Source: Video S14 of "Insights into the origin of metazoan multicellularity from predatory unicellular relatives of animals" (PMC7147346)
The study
The authors describe the cell structure, life cycle and behaviour in culture of three newly found unicellular relatives of animals, Syssomonas multiformis, Pigoraptor vietnamica and Pigoraptor chileana, using light and electron microscopy.

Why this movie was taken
It is part of the basic description of live Pigoraptor vietnamica (clone Opistho-1, from a freshwater lake in Vietnam). The clonal culture is kept with the bodonid flagellate Parabodo caudatus, supplied as food and itself grown on Pseudomonas fluorescens bacteria. The caption says a dead Parabodo cell is in the scene; no label marks which object it is. P. vietnamica swimming cells are elongated-oval, 5-12 µm long, with one flagellum of 9-14 µm; cells with a large food vacuole become roundish. Single panel, no stain or fluorescent marker; the blue tint carries no information. According to the methods, live cells were viewed at 22 °C with a 63x water immersion DIC objective and an analog video camera. No clock, frame interval or scale bar is given; many frames are repeats.

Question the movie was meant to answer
How do Pigoraptor vietnamica cells behave around a dead Parabodo cell and towards one another, and does this change over time?

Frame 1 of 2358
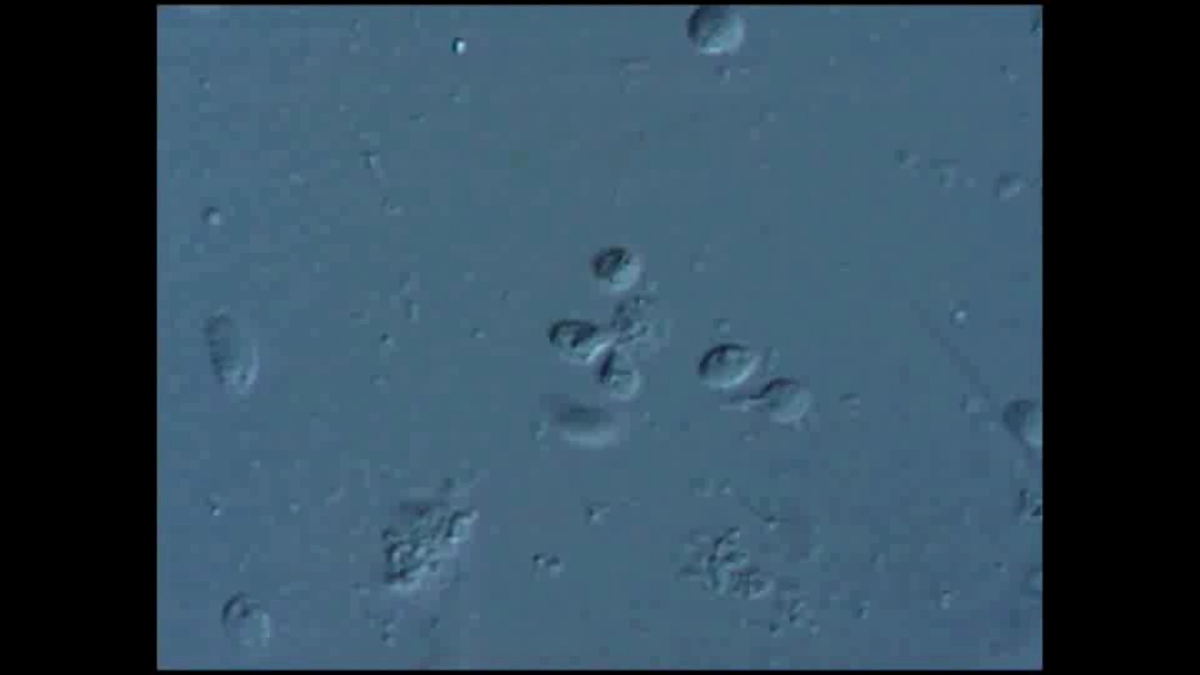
Pigoraptor vietnamica is a single-celled predator of the Filasterea, a lineage that branched off just outside choanoflagellates and animals (PMC6188563), and here it lives with its prey, the bodonid Parabodo caudatus, which in turn eats bacteria. A hungry Pigoraptor swims with one flagellum as an elongated oval; after a meal, a large food vacuole rounds it up. The unrelated flagellate Colpodella draws out the contents of the same prey species, and several can attach to one prey cell (PMC9027189). A dead or leaking cell could also release solutes that attract or excite more feeders; the filasterean Capsaspora moves more in response to proteins from its prey (PMC12422584). The movie tests whether a carcass gathers Pigoraptor cells, and whether they ignore, compete with or join one another there.

Cells are already grouped at the start. Two have narrowed ends that meet beside a small granular mass, and a third, rounder cell sits just beyond it. The mass has no smooth cell outline, so it is probably the dead Parabodo, though bacterial debris, like the coarser clumps elsewhere, could look similar. The tapered ends suggest attachment or feeding, but one frame cannot separate these from chance contact or late division. A second pair lies close by, one member with a thin extension, while other cells are scattered singly. Their size and smooth oval shape fit Pigoraptor, although some could be living Parabodo. Attraction cannot yet be judged without seeing cells arrive.

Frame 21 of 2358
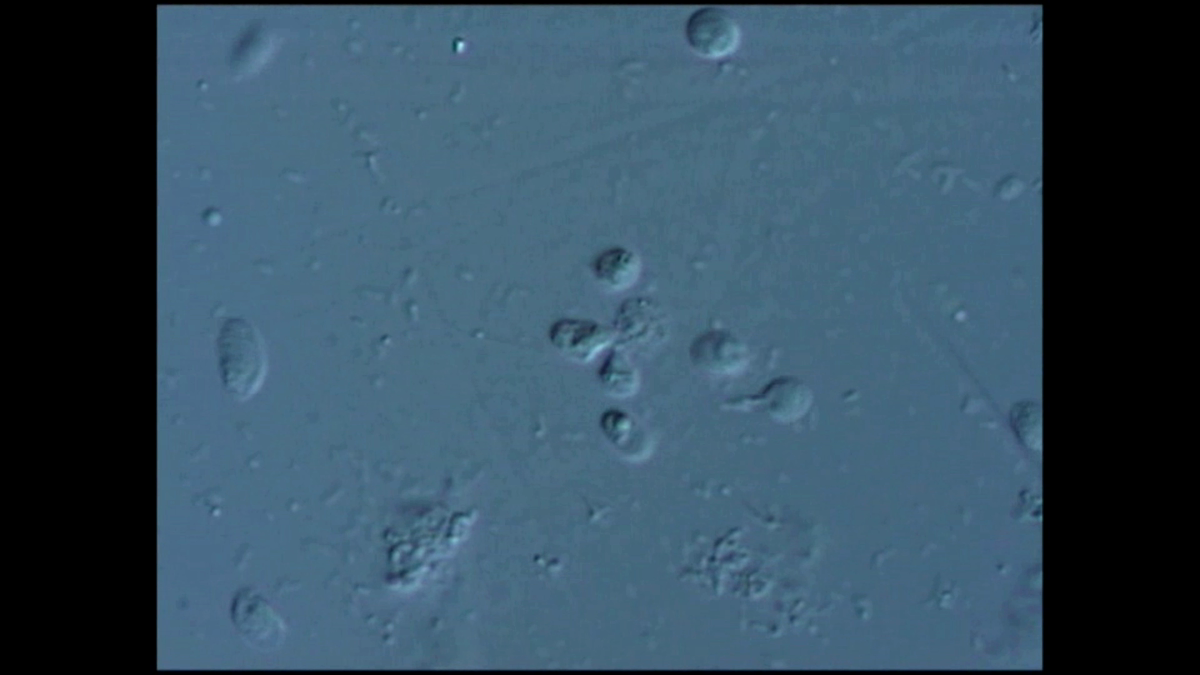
A fourth cell, probably a swimming Pigoraptor, stops moving across the field and lingers beside the group. It was passing just below the two tapered cells, then pivots so that the end holding a dense inclusion, perhaps a food vacuole, faces them, and it edges back toward the lower one without clear contact. Turning and staying would fit a response to solutes leaking from the carcass, but one visitor could also have stopped by chance.

The two tapered cells hold their position and shape, with their narrow ends still meeting at the granular mass. This stillness while other cells move favours attachment over a passing touch, although no material is seen entering them. The mass now shows a rounded, granular body about the size of a cell, which strengthens its reading as the dead Parabodo. In the nearby pair, one cell rocks in place, perhaps on its flagellum, while the partner with the extension stays still.

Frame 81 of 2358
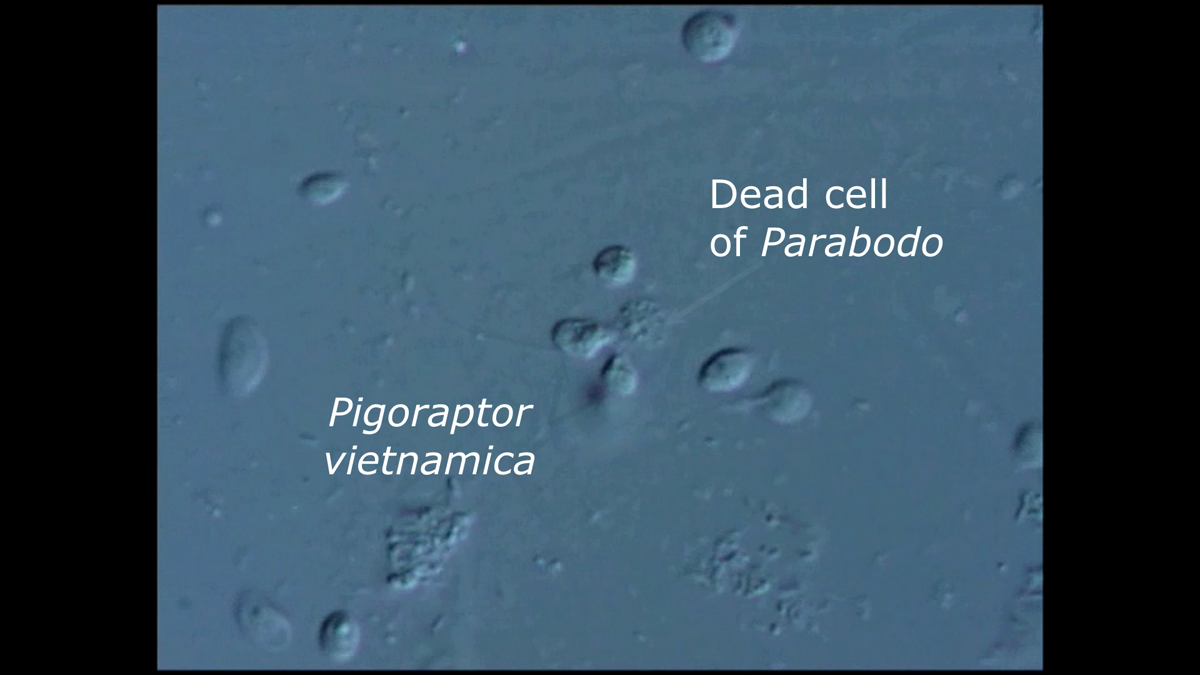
The labels now settle that the granular body is the dead Parabodo, confirming the earlier reading. The two tapered cells keep their narrow ends on it, and a thin line, probably the flagellum, trails from one of them on the side away from the carcass. Attachment by the end opposite the flagellum would suit feeding, though no transfer of contents is visible yet and the carcass has not clearly shrunk.

The fourth cell does not leave. It swings and tilts in and out of focus, ending blurred beside the lower attached cell, so it is moving in depth as well as sideways. Its long stay makes a chance stop less likely and suggests attraction, although sticking or tethering is possible.

Two more swimmers come nearer: one meanders in with a net shift toward the group, the other has just entered the field. Neither path is direct enough to show chemotaxis. In the neighbouring pair, one cell still turns beside its motionless partner.

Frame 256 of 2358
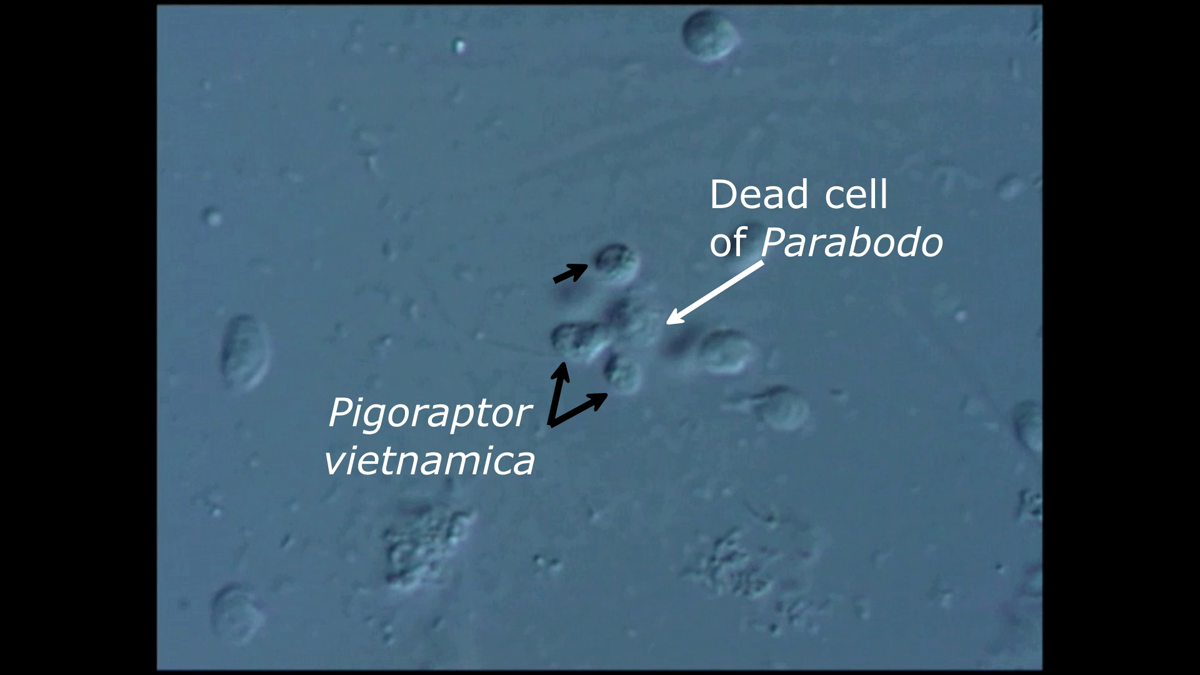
Swimming cells, probably Pigoraptor, are now gathering around the dead Parabodo, which supports attraction to the carcass. The picture is held still while the labels appear, so the lack of motion then says nothing about the cells. Once it resumes, the swimmer that had been meandering toward the group comes closer and is lost among blurred bodies beside it. Another enters from the far side and heads inward. The fourth cell passes over the neck of the lower attached cell. By the end, blurred bodies lie against the carcass, beside the rounder cell and next to the neighbouring pair. They are out of focus, so contact is uncertain. One distant swimmer leaves, so not every cell responds.

The arrows identify the two attached cells and the rounder one as Pigoraptor, about 7-9 µm across by the scale bar. The attached pair stay put despite the visitors, with no sign of displacement. Solutes leaking from the carcass probably draw cells in, though chance crowding remains possible. Blur over the carcass prevents judging whether it is being emptied.

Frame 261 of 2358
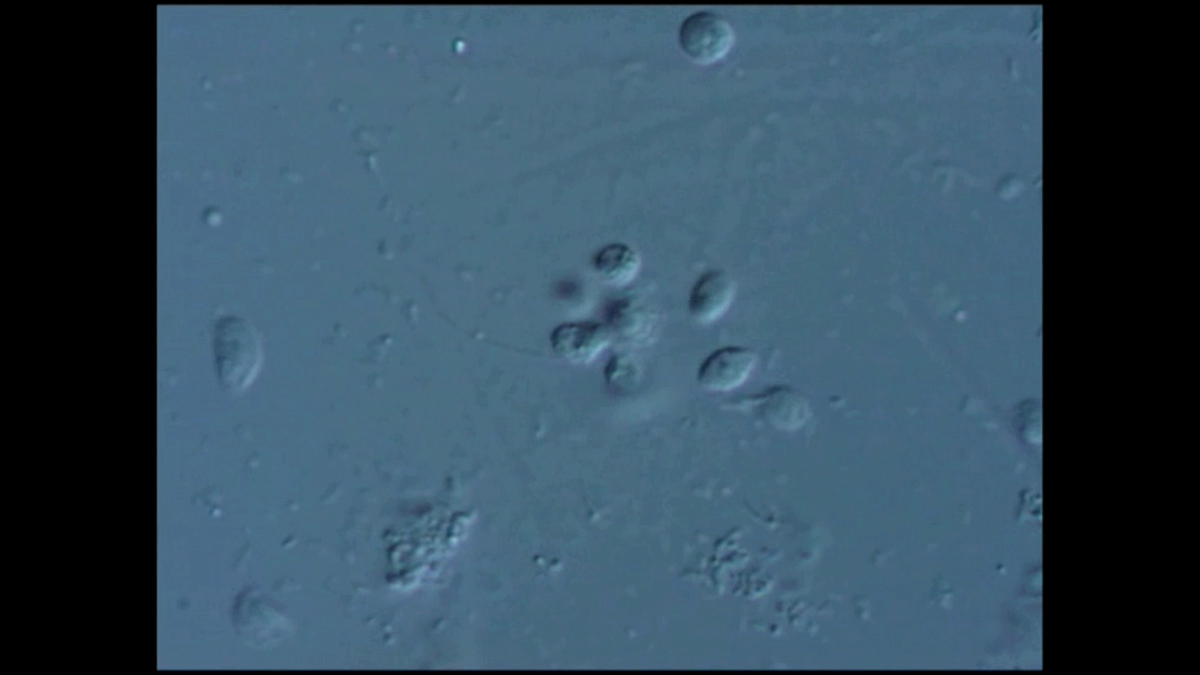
A further swimmer, probably Pigoraptor, is closing in on the dead Parabodo. It is probably the blurred body that had been approaching from well outside the carcass's free side, and it is now in sharp focus between the neighbouring pair and the carcass, an elongated oval without the roundness of a fed cell. This inward step adds to the case for attraction, but it covers only a few frames, a second blurred visitor was close enough to be the same cell, and nothing has been touched.

Visitors do not all settle. The blurred body between the carcass and the neighbouring pair has gone from there, and a faint, defocused shape now lies under the lower attached cell. This may be the same cell, moving over or under the group. Another blurred body stays beside the rounder cell. The rocking member of the pair tilts to show a pointed, lemon-like profile, so its earlier roundness was partly orientation.

The two attached cells keep their hold, and the carcass remains granular, with no visible loss of contents.

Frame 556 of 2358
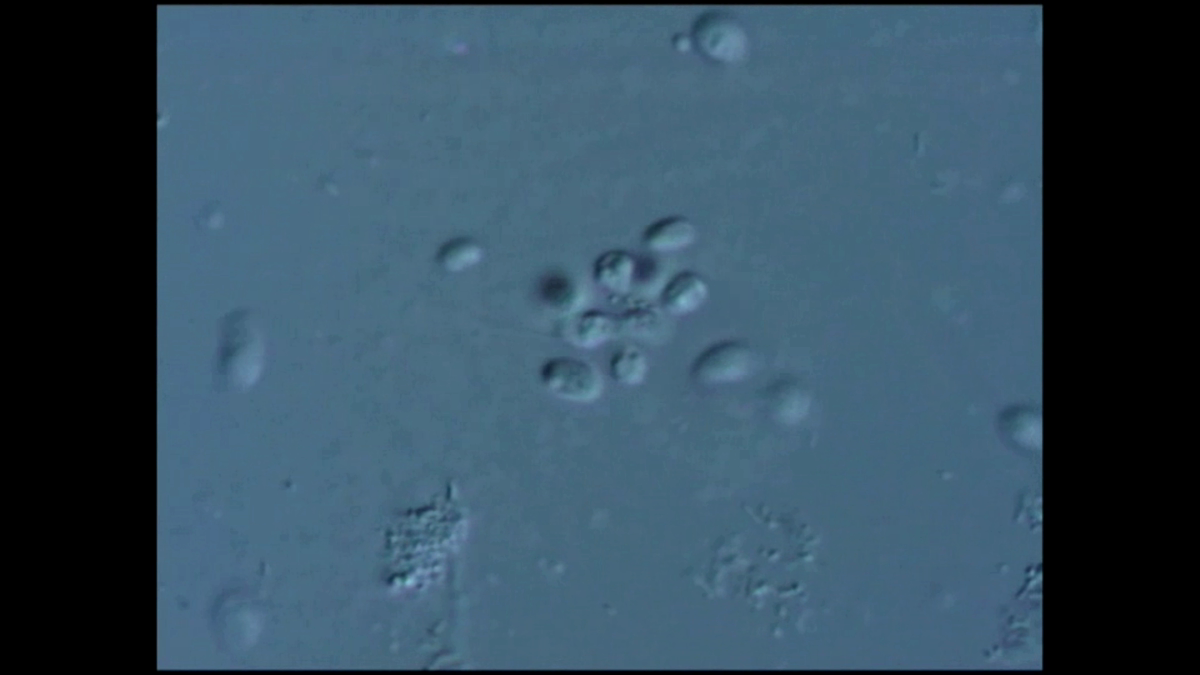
The dead Parabodo is now drawing a crowd, probably because solutes leaking from it bring in swimming Pigoraptor or make them stay. The count near the carcass first rises and falls as visitors come and go. One cell, possibly the visitor that was closing in, then takes a place on the free side of the carcass and keeps it to the end, though firm attachment is not visible. Most of the gain comes late: cells approach from the far side, and soon several oval or defocused bodies ring the group. The focal plane shifts here, but a sharp oval cell below the attached pair occupies a place that was empty before, so at least part of the increase is real.

The first two cells are not displaced, and newcomers gather beside them, so I see no sign of exclusion. Local recruitment now explains this better than chance crowding, since the surrounding field has not filled similarly. The carcass looks smaller, but the refocusing and overlapping cells prevent reading that as consumption.

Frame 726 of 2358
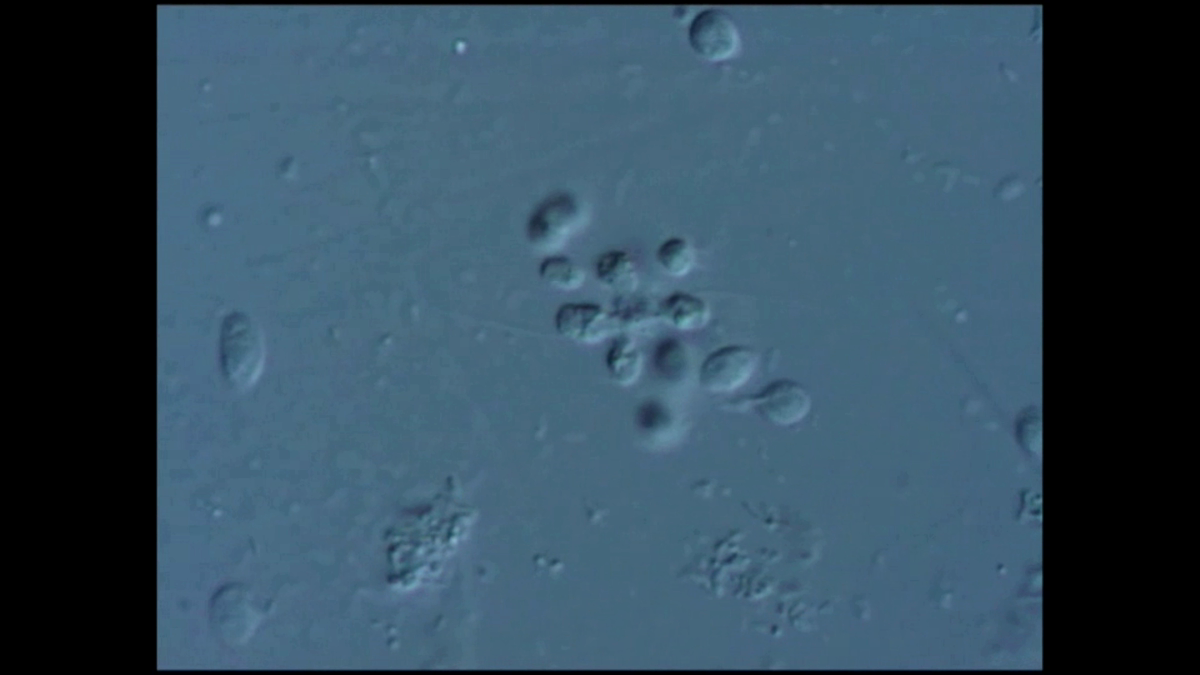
The dead Parabodo is now holding a ring of Pigoraptor, with a stable core and a more mobile outer crowd. The cell on its free side turns until its inner end lies against the granular mass, and a faint line, probably its flagellum, trails outward. Matching the posture of the first two cells, this makes a third attachment likely, though the contact itself is hard to resolve. The rounder cell keeps its place, so four cells closely surround the carcass.

Farther out, turnover continues. The sharp oval below the attached pair leaves that spot, while blurred cells hover nearby and shift from place to place. A brief refocus brings different bodies into view, showing that the crowd also extends in depth. Two smaller profiles persist on the far side, but tilting swimmers can look round without having fed.

Retention by contact may now add to attraction by leaking solutes. Neighbours again feed or wait side by side without visible displacement, and I cannot see contents being transferred.

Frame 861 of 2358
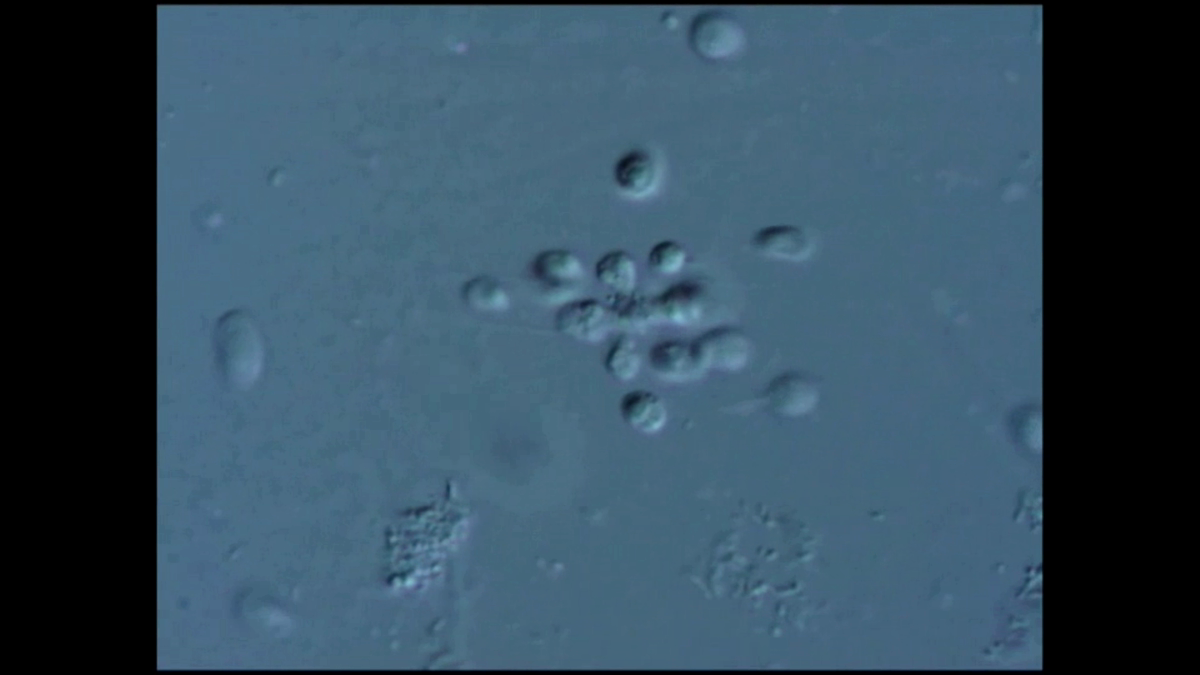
The Pigoraptor group around the dead Parabodo is still growing, now mostly from outside, probably because the places at the carcass in this plane are taken. The four inner cells keep their positions around the granular mass, while a blurred cell below them comes into focus as a round, granular body and then stays with only small shifts. The large cell on the far side moves away from its neighbour, rounds in profile and hovers a body length or two from the core, so arrivals can linger without touching food.

One newcomer does reach the core, from another depth. A defocused body slips in past the neighbouring pair, comes to lie over the outer end of the third attached cell and is still there at the end. Stacking is therefore one way in that displaces nobody visibly, though contact cannot be resolved.

One oval swimmer appears well outside the group and comes up beside it within a few dozen frames, and another lies nearby on the opposite side by the end. This inward traffic fits a leaking attractant, though no gradient is measured. Late on, the focus rises away from the neighbouring pair, so bodies sharpening beside them may already have been there. The carcass persists, and neither its loss nor fusion between feeders can be shown.

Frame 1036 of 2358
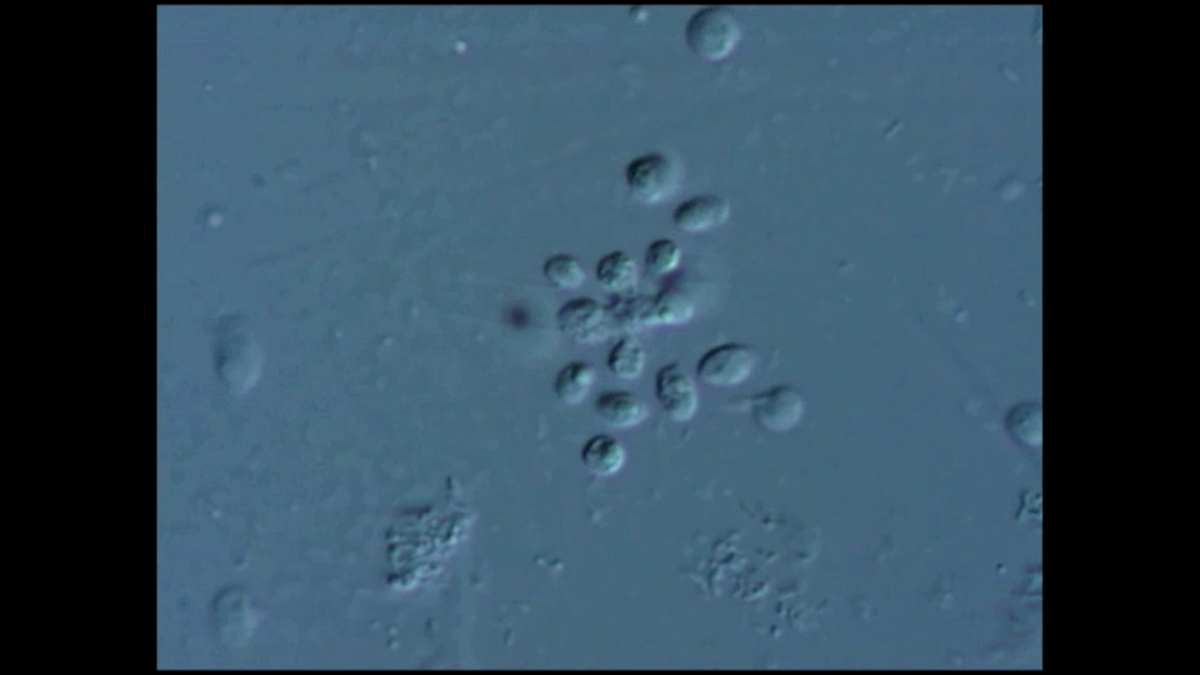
The Pigoraptor gathering is still recruiting, mainly on its lower side, while the core around the dead Parabodo stays fixed. The round granular cell below the core drifts sideways and then steps outward, ending about 12 µm, or one and a half body lengths, from where it was. Two ovals swim in from the far side, reach the gap and stay, side by side with the inner cells. The sideways drift came before they were near, but the outward step coincides with their arrival beside the round cell, so this could be displacement. No contact or push can be resolved.

Not every visitor is retained. An oval, perhaps the one seen earlier on the far side, comes up against the upper edge, lingers briefly, then moves out beside the hovering rounded cell. With the inner places occupied, late arrivals probably wait or search nearby, held by leaking solutes or by the other cells. A defocused body also persists beside one attached cell, so the crowd remains layered.

The attached cells look more granular, and the carcass less distinct, but focus shifts too, so neither proves feeding. The cells stay separately outlined, with no visible fusion.

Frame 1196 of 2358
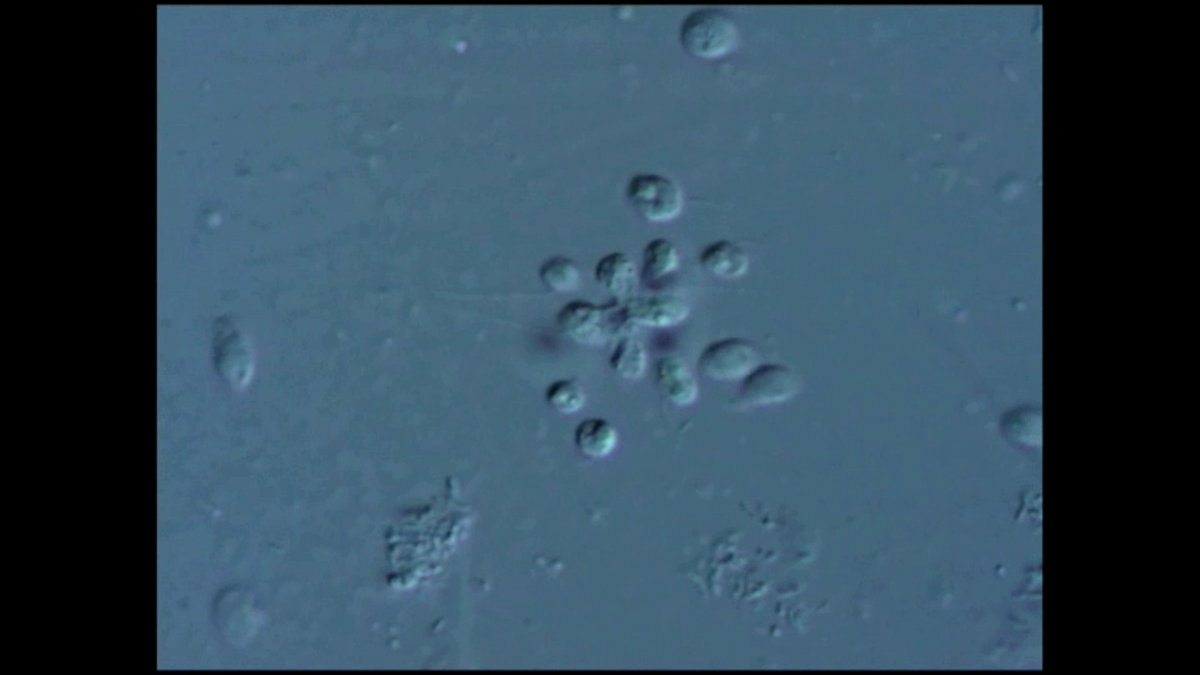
The Pigoraptor cells at the dead Parabodo are holding a rosette, while those around it keep shifting position rather than dispersing. The inner cells keep their places, and in the sharper later views several taper toward the carcass, the lower one into a wedge. With faint lines trailing outward, probably flagella, this strengthens the case for feeding by the end opposite the flagellum, though no contents are seen passing.

One of the two ovals I described as settled below the core did not stay. It lifts out of focus, and a blurred body, probably the same cell, then shifts inward to lie beside the core at another depth. The visitor that had withdrawn from the upper edge returns and lingers there, so leaving need not mean losing interest. Both moves fit local searching around leaking solutes.

In the neighbouring pair, the partner with the extension, previously still, swings out and then comes to lie against its companion. Overlap in depth could mimic contact, and fusion is not visible.

